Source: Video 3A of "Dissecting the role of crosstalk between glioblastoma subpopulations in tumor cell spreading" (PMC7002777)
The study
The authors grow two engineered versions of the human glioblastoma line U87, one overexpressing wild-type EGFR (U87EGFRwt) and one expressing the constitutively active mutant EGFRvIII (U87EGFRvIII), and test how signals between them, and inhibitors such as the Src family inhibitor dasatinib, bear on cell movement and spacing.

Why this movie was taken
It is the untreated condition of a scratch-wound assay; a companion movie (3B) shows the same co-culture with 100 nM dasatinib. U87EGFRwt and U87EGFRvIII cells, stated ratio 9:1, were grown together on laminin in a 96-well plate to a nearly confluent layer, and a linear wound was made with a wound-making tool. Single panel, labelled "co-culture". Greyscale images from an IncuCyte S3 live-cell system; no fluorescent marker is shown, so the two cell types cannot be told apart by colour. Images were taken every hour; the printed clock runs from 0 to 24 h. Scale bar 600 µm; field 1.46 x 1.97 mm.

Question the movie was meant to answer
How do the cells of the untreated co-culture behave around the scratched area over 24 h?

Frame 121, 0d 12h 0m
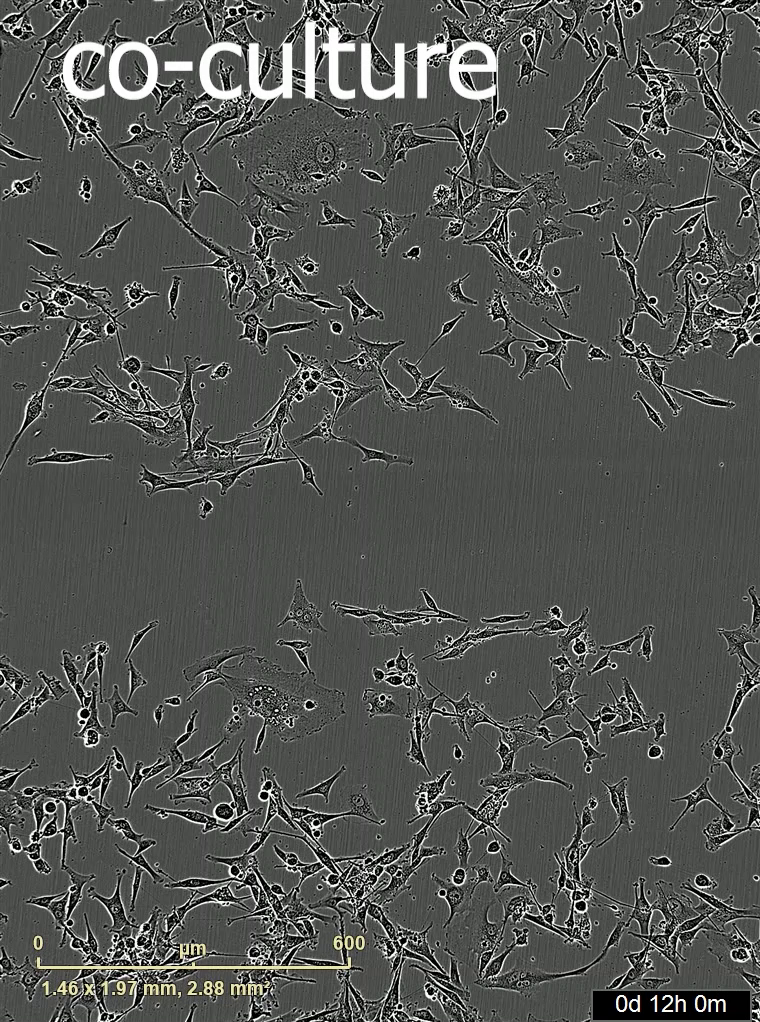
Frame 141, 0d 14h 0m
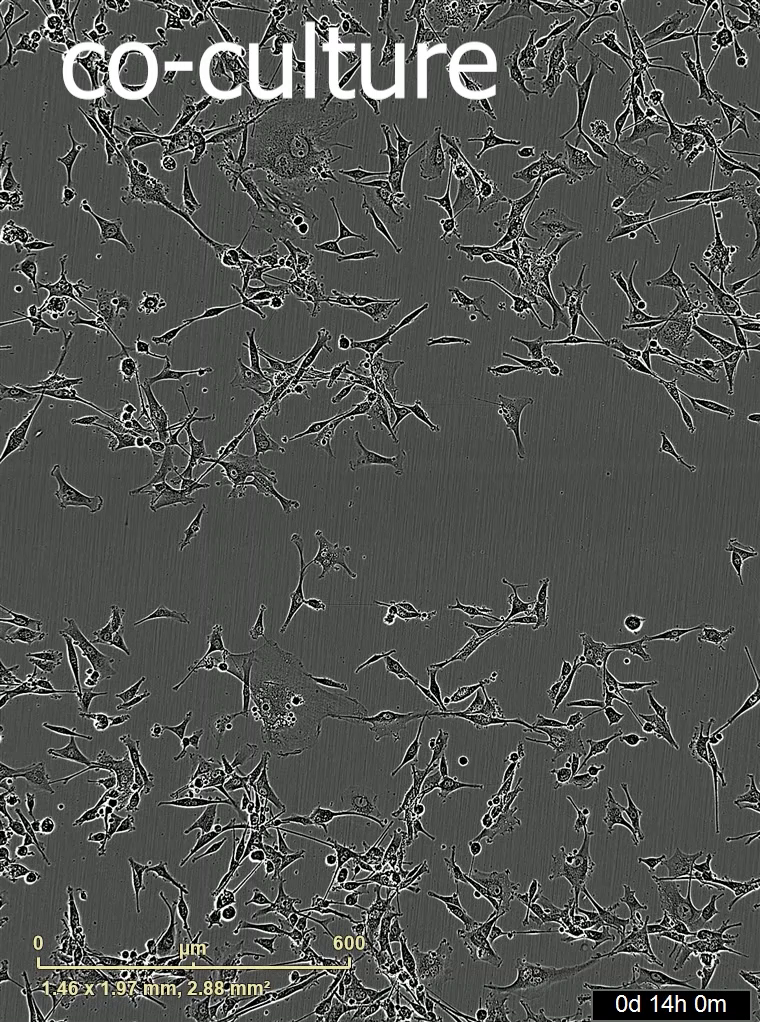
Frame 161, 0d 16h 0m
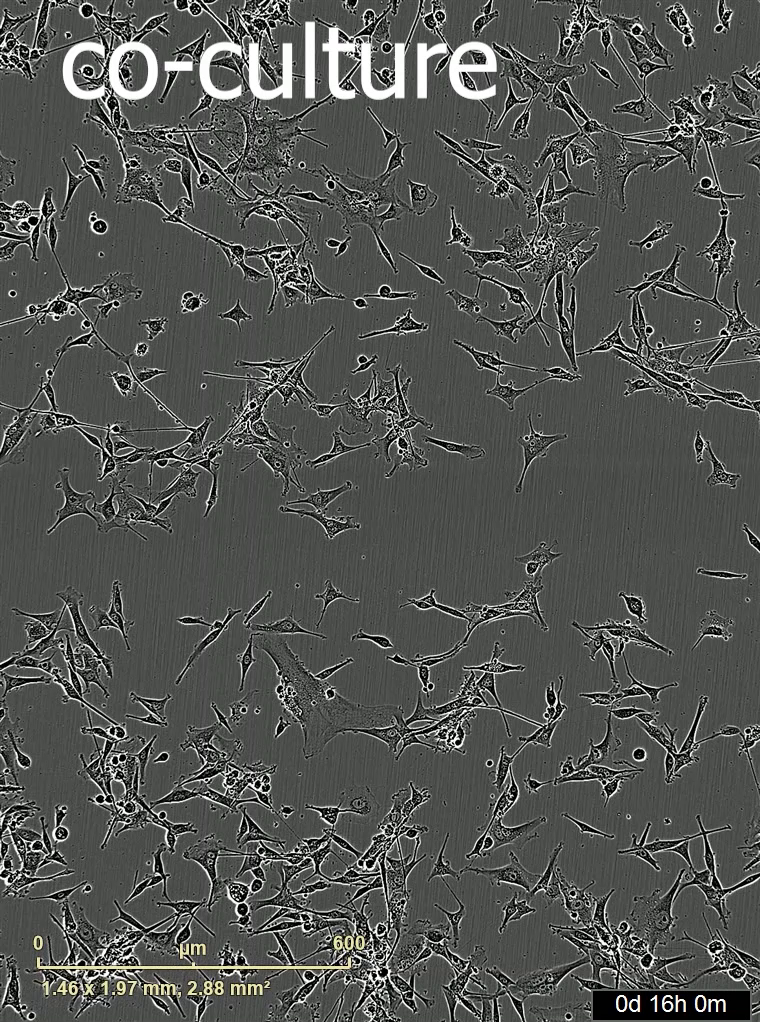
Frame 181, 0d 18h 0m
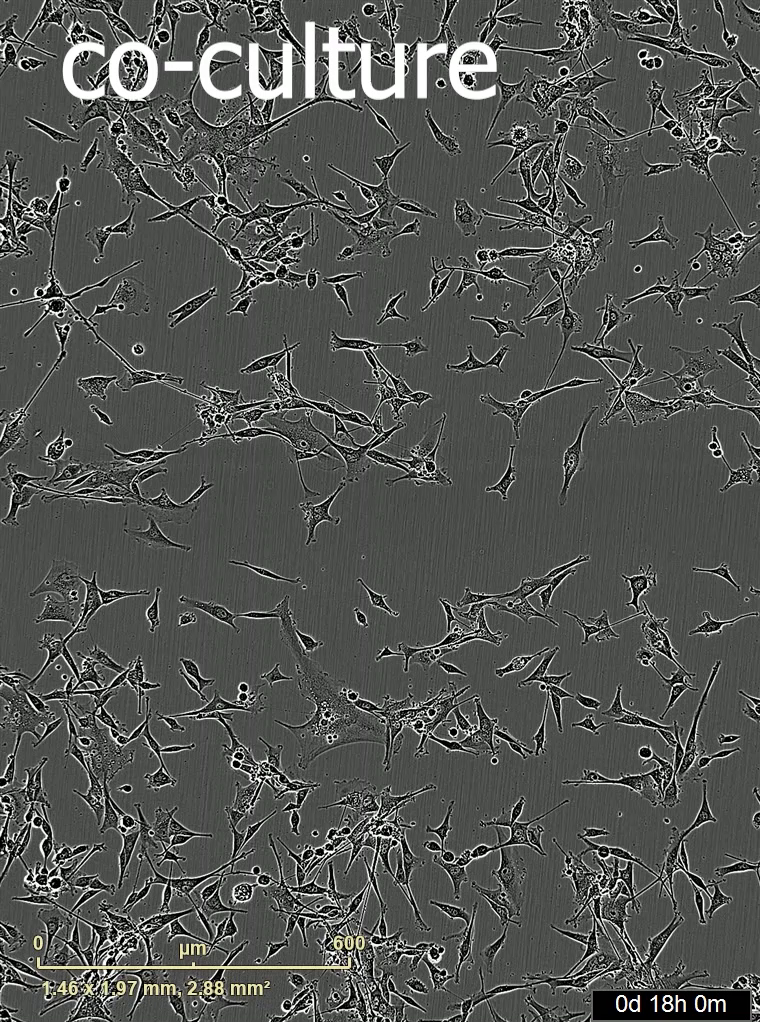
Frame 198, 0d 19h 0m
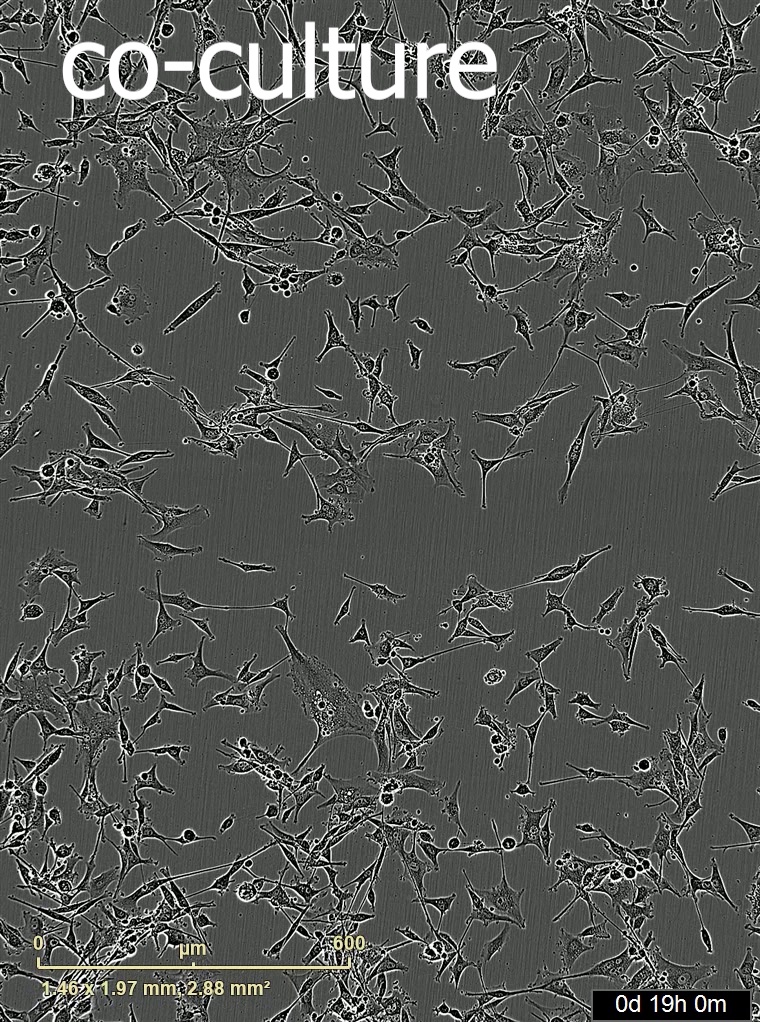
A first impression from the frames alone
An isolated rounded, blebbing cell seems to travel for hours, then re-spreads as a spindle. Seen: a rough-edged, blebby round cell lies in the bare patch at 12, 13, 14, 15 and 16 h. It appears to shift stepwise, by up to roughly 40 µm in some hours and about 100 µm in total. A spindle cell occupies its place at 17 h. If this is one cell, it stayed rounded far longer than a mitosis, moved at speeds similar to the spindle cells, and then re-adhered. Known: some tumour cells, including glioblastoma lines, switch between bleb-based and mesenchymal movement. Inference: this could be a reversible, weakly adhesive state that the notes do not describe. Passive drift of a loosely attached cell, or a mix-up between neighbours at hourly sampling, is also possible.

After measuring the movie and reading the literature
One blebbing round tumour cell travels, then re-spreads
In an untreated glioblastoma wound culture, one cell (1 of 1 followed in detail) was round and blebby in four consecutive hourly images, probably seven, while it changed position, then flattened and stayed a single living cell to the end of the movie.

Untested, and needed for any mechanism: minute-scale imaging, a DNA label, F-actin or ROCK inhibition, a death marker and a cell-type marker. None exists here. What follows rests on one cell.

Adherent tumour cells normally round up to divide or die. This cell appears to have done neither. It is round with a ragged outline at 12, 13, 14, 15 and 16 h, as the first reader said; enlarged, it bears discrete lobed blebs at 10, 14 and 16 h. The same-looking cell can be followed back to 10 h. It covers 128 µm of path at 12-16 h, or 240 µm at 10-16 h, in hourly steps of 10 to 57 µm. Debris and registration show little drift, although the check is weak at 13 h and a vertical 5 px shift falls at 14-15 h.

Is it one cell? At 14-16 h it is alone. At 16-17 h three cells in the patch become three cells, so the 17 h spindle is very probably the former round cell. At 12-13 h it touches a flat neighbour, and the segmentation did not separate it at 10-13 h, so the early links are by eye. It was round for at least three hours, probably six. It then stays one living cell to 24 h, moving about 9 µm/h against about 40 µm/h before.

The best reading is reversible rounding with blebbing and displacement. In Video 1B, pure EGFRvIII at 20-min sampling, 1 of 3 followed cells alternates between round-blebby and flat. The other 2 never re-spread, and the alternating one seems to die. So 1B shows reversibility in one cell, not the whole sequence; 0 of 5 other movies show that. Video 3B has more round-object detections under dasatinib (295 against 43), but these are not cell counts and were not tracked. In the main movie, 1 of 25 automatic tracks lasted three hours: this cell.

Mitotic slippage is the chief rival. Brief bouts between images and passive nudging by the neighbour also remain. Bleb-driven force and EGFRvIII identity are inference.

Fig. 6, the figure of this experiment, plots wound width and confluence; Fig. 5 plots average speed. The Discussion offers an amoeboid switch only as a hypothesis under dasatinib. Figs 1-4 and 7-9 and the supplementary images were not opened. Switching between blebbing and spread motility is well known in other cells (abstracts). This is one example of a known kind, of interest because it occurs without the drug.

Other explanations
1. Prolonged mitosis with slippage (about 17%). For: re-spread as one cell without dividing; size at 15 h (982 µm2) lies within that of three smooth round cells (734-1081 µm2). Against: lobed blebs at 10-16 h with large displacement; the one labelled 1B division was bright and round near frames 40-70 and two daughters by frame 93. No DNA label, so not excluded.

2. Repeated brief rounding bouts sampled hourly (about 10%). For: one 1B cell flickers between states. Against: round at every hourly image from 10 to 16 h.

3. Mix-up between neighbours: about 5% for 13-17 h; about 25% that at least one 10-13 h link is wrong, which would shorten the rounded time without removing the finding.

4. Passive movement of a loose cell (about 6%). Against: debris nearly fixed and registration small, though that test was weak at 13-15 h. Convection or towing by the neighbour before 14 h is not excluded.

5. Apoptotic blebbing, or recovery from it (under 5%). Against: spread and alive to 24 h. No death marker.

6. Frame or display artefact: rejected.

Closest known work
Nearest opened paper: PMC7002777 (source). Same cells; proposes an amoeboid switch under dasatinib as a hypothesis. Left as new: one example, in untreated culture, of a rounded blebbing cell that displaces and re-spreads.

Also opened:
- PMC12921552 (same system; keywords only): no match for amoeboid, rounded, bleb or morphology.
- PMC4807848 (passages): rapid rounding stores surplus membrane as bleb-like protrusions; trypsin-detached cells and modelling, no migrating state lasting hours.

Abstracts only, not opened:
- PMC4328143: reversible switch to stable-bleb motility; zebrafish progenitors.
- PMC10778383: blebbing induced in a subset of HT1080 cells.
- PMC3443221, PMC8423822: mode switching in 3D matrices or channels.
- PMC3006339: mitotic arrest ending in slippage or death; drug-treated.

My searches found no glioblastoma report of this sequence in untreated 2D culture, but they match only titles and abstracts of openly licensed papers.

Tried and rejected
Repeated frames, global drift and debris drift were checked and do not explain it, with the weak points given above. The automatic search of the main movie gave 25 tracks and 1 lasting 3 or more hours, the target at 14-16 h. That filter misses touching cells and missed the target at 10-13 h, so it is not a prevalence estimate; the script stopped before tracking Video 3B and was not rerun. A looser cut gave montages only. Other blebby round cells at 1-2 h and 4-5 h in the same patch were followed only by eye. A speck near (207,255) gave unreliable matches and was dropped. The cell's origin before 10 h is unresolved: two candidates at 9 h. No comparison of speeds for other round or spread cells was made.

